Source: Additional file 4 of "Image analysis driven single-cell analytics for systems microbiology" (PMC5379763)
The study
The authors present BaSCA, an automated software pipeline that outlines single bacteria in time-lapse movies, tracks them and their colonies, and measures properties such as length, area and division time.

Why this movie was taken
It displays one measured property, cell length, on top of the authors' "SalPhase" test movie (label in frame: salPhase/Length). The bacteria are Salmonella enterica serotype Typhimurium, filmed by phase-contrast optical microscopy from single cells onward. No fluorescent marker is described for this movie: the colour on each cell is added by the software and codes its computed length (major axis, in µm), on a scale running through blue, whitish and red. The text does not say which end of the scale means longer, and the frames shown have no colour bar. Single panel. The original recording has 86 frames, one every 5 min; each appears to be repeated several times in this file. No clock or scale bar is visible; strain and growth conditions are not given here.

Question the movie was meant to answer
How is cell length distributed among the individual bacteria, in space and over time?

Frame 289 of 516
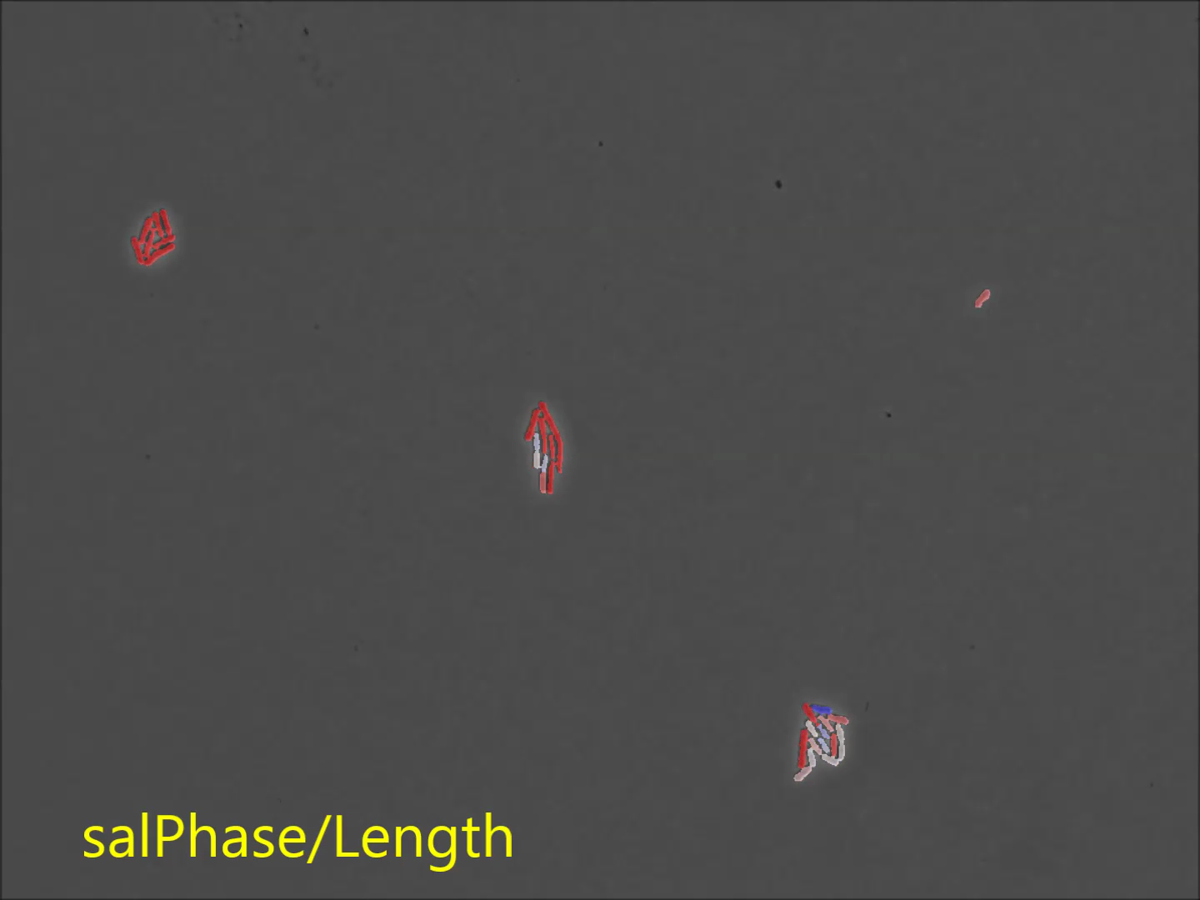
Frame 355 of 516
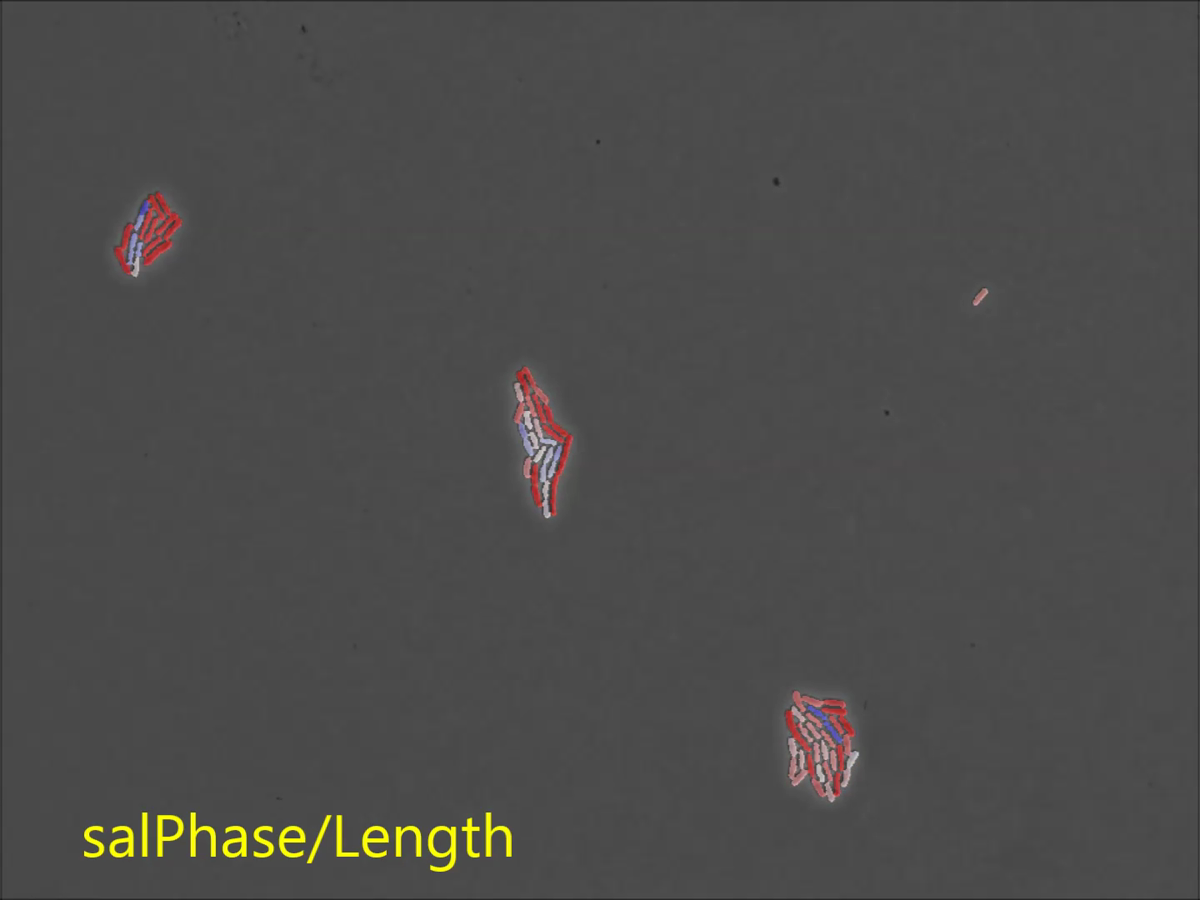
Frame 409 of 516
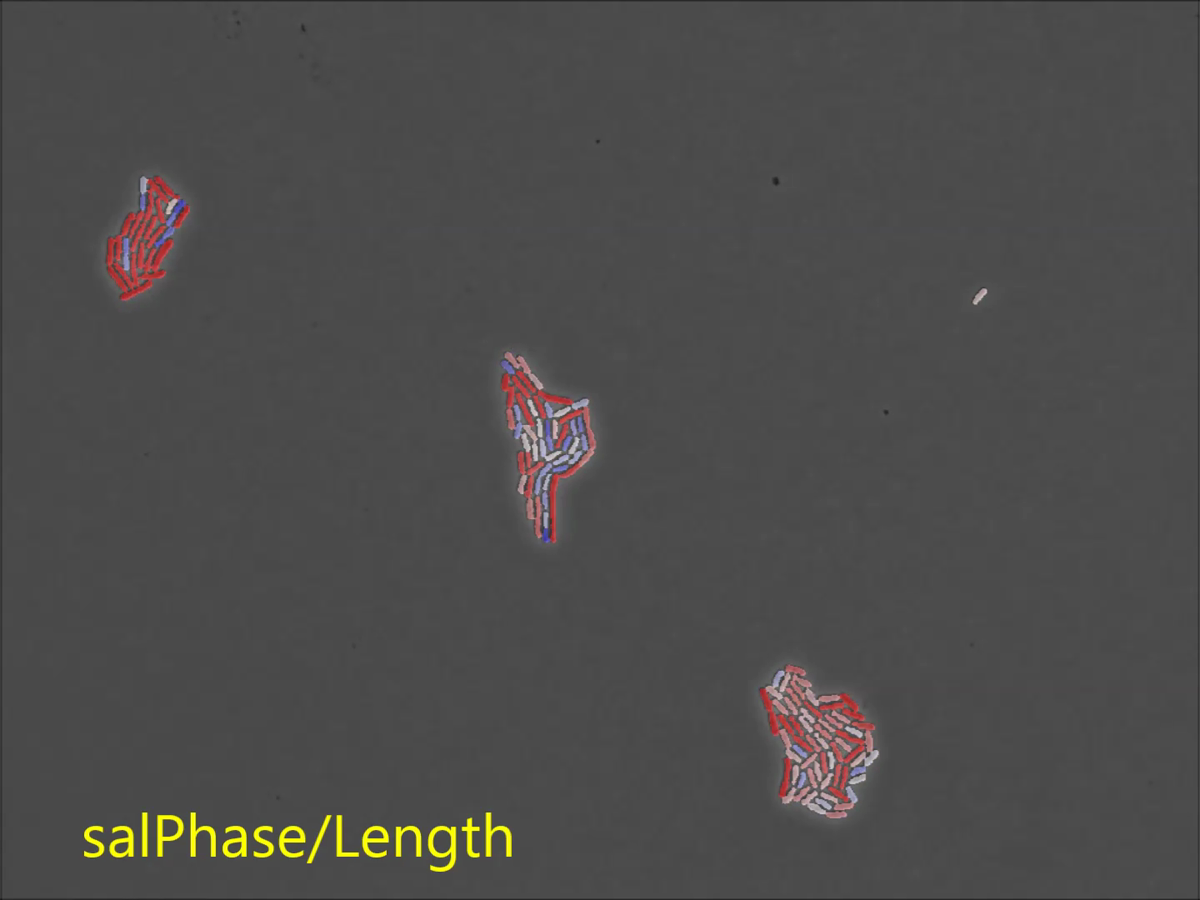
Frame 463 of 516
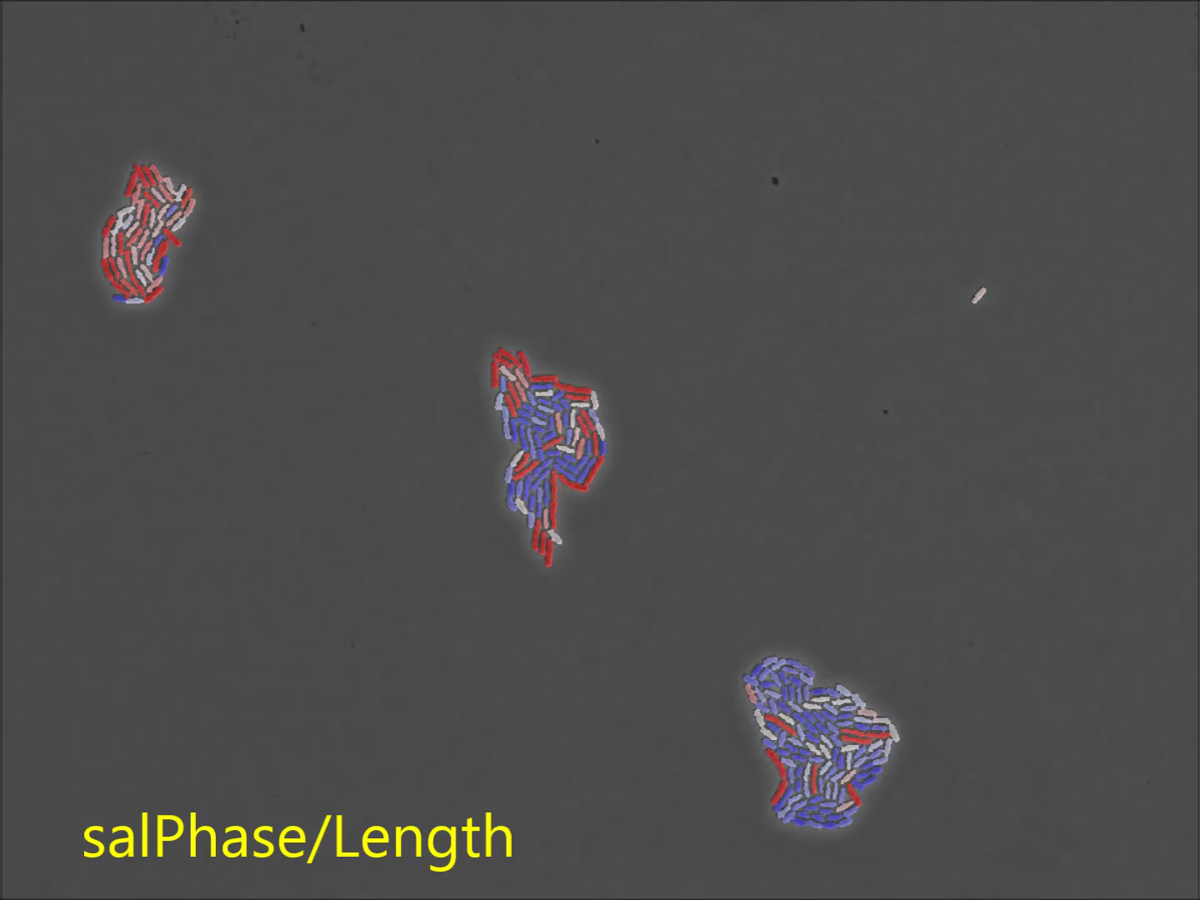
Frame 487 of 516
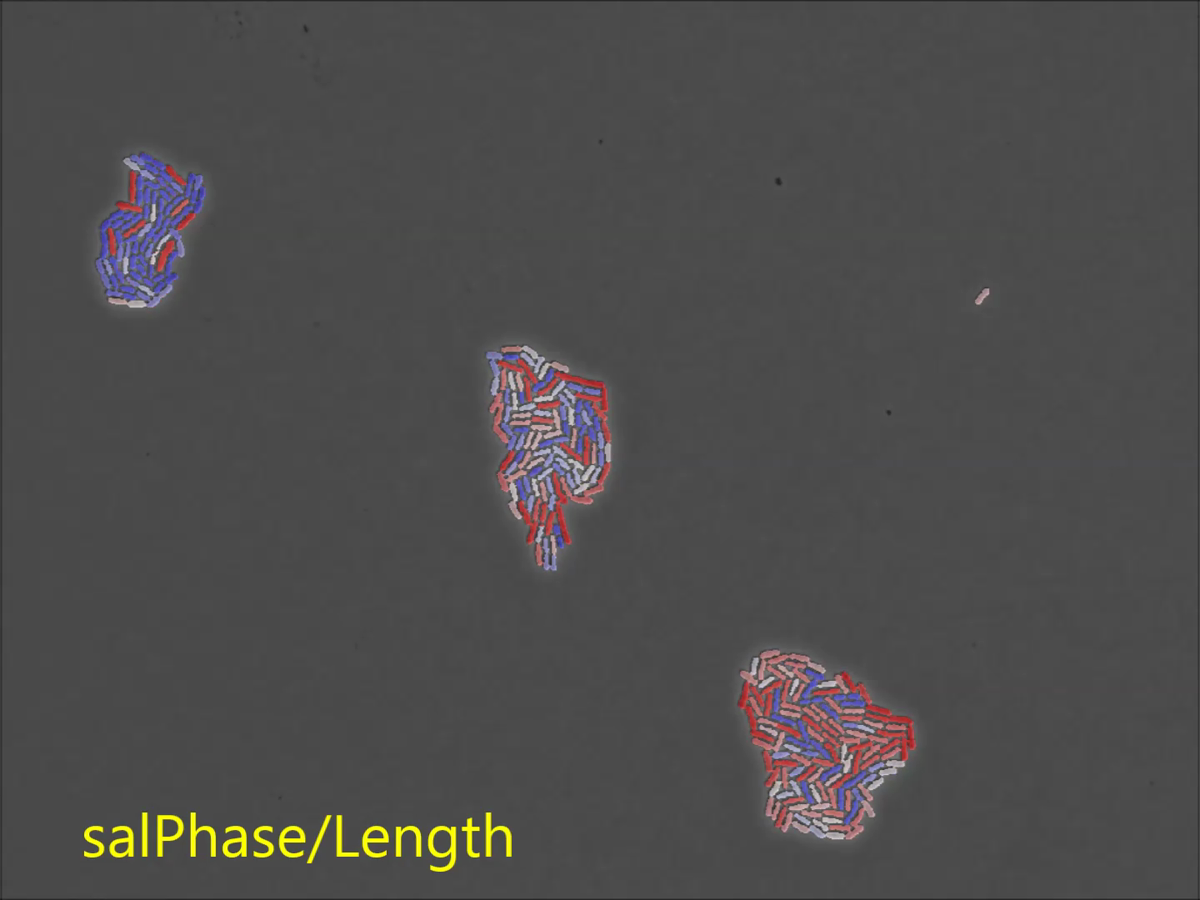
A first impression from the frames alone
Division synchrony in one colony persists for several generations instead of fading. Seen: the founder's first descendants divide in a staggered way (frames 205-234), yet the colony then swings between mostly long and mostly short readings near frames 263/277, 321/350, 365/394, 423/452 and 487/511. The waves stay about 10-25 min wide. Known: ordinary variation in interdivision time usually blurs synchrony among descendants of one cell within a few generations. Inference: timing variation may be unusually low, mother-daughter cycles may be correlated, or neighbours or the growth pause may have reset phases. The central colony is much less synchronous, so this is not a general property of the field. The length code saturates, which may exaggerate synchrony.

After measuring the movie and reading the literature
Bacteria in one colony keep dividing in step
In one of three Salmonella colonies the descendants of a single cell still divided in clear waves at the seventh generation, which the source paper already reports and ordinary cell-size control can explain; whether the waves stay equally narrow is less certain.

Two tests limit this result, so they come first. Kin against neighbours could not be tested without single-cell tracks, and repetition in the Multi-SalPhase movie could not be tested because my measure failed its positive control. Also, wave widths from my own raw-movie counts (11.1, 4.5, 13.9, 18.0 min) suggest some widening, unlike those from the authors' tracking.

Descendants of one bacterium start in step and are expected to drift apart as their cycle lengths vary. The first reader saw that the lowest Salmonella colony does not seem to. The waves are real in this 1 colony of 3. In the authors' generation-index movie, successive generations divide at median times of 97, 135, 180, 227, 275, 318, 365 and 422 min, and the half-widths of the five complete waves, generations 3 to 7, are 9.4, 9.5, 9.4, 9.3 and 11.4 min. Between waves 95-100% of the colony is in one generation. Raw-movie counts and unclipped lengths, which do not use the authors' tracking, still show steps at generation 7. The dramatic red-to-blue flips are exaggerated by a clipped colour scale.

Is this unexpected? With the published cycle variation (CV 0.20), independent cycles predict a half-width of about 21.6 min at generation 7. None of 2,000 simulated trees was as narrow as the tracked colony at both generations 6 and 7. Generations 3 and 4 alone do not tell the models apart, and the raw-count width at generation 7 would fit independent cycles.

Bacteria control their size: cells born long divide sooner, and the paper reports a correlation of about -0.45. An adder simulation with the same cycle variation and 5% growth-rate noise reproduces the tracked widths. At the published 18% it does not, so the explanation needs that figure to be inflated by fitting error or pooling. That is untested, and size control as the cause remains an inference.

The central colony has broader waves (14-23 min). It fits independent cycles at generations 3-5 but is narrower than they predict at 6-7, so colony 3 may differ in degree and starting spread rather than in kind.

The source paper already states that colony 3 divides more synchronously across generations, with Figs 14-16, Table S2 and the generations movie. That adder control prevents timing noise from building up in clonal colonies is also in print (PMC10793411). What remains new is a per-generation width measurement in one recording. The effect is real, reported, and probably ordinary.

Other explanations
1. Low timing variation alone (about 15%): colony 3 does have the lowest cycle CV (0.20 against 0.25 and 0.27; Table S2), and the raw-count width at generation 7 permits it. The tracked widths at generations 6-7 speak against it (0 of 2,000).
2. Inherited growth rates or cycle times as main cause (about 7%): mother-daughter growth-rate correlation is known in E. coli, but adding it to the adder widened the waves.
3. Neighbour effects or a reset by the initial pause (about 5%): untested, because kin and neighbours cannot be separated without tracks. A common start does not by itself explain later non-widening (inference).
4. Tracking or colour artefact (about 8%): the waves are not artefact (raw counts and lengths), but the constant width depends on the authors' tracking and my area proxy.
5. 'Not general, because the central colony is less synchronous': partly right. Colony 2 is broader, and at generations 3-5 it fits independent cycles (P 0.84, 0.80, 0.14). At generations 6-7 it is narrower than they predict (P 0.015, 0.022; both together 0.4%). Colony 1 is narrower than predicted at 3 of 5 generations, wider at generation 3. Early irregular division of long founders may set the starting spread (colony 2 founder 62 px at real frame 28; inference).

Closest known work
PMC5379763 (source, opened): the same colony and the same synchrony claim; no test of whether spread accumulates.
PMC10793411 (opened, passages): timer against adder in C. glutamicum microcolonies; adder control makes variation in colony population oscillate and decay, timer control does not remove it. Same principle; different species and a between-colony measure.
PMC8557071 (opened, passages): same group; closer relatives more synchronised in division time and length.
PMC6077223 (opened, passages): E. coli size-dependent cycle times and mother-daughter growth-rate correlation.
PMC10313040 (opened, passages): HeLa cells desynchronise with cycle-time variability.
PMC9822260 (abstract only): interdivision-time correlation patterns.
Left as new: only the per-generation spread and its comparison with models, in one recording.

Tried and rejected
Segmenting the coloured length movie failed because touching cells merged. Connected components in the generation movie were too coarse, so area shares were used. The count-oscillation metric could not separate the colonies. SDs in a check are inflated by early colour misclassification; quantile widths were used. My first version wrongly said the 10-90% width was a third of a cycle; it is about half or more. Two theory searches found no matching paper.

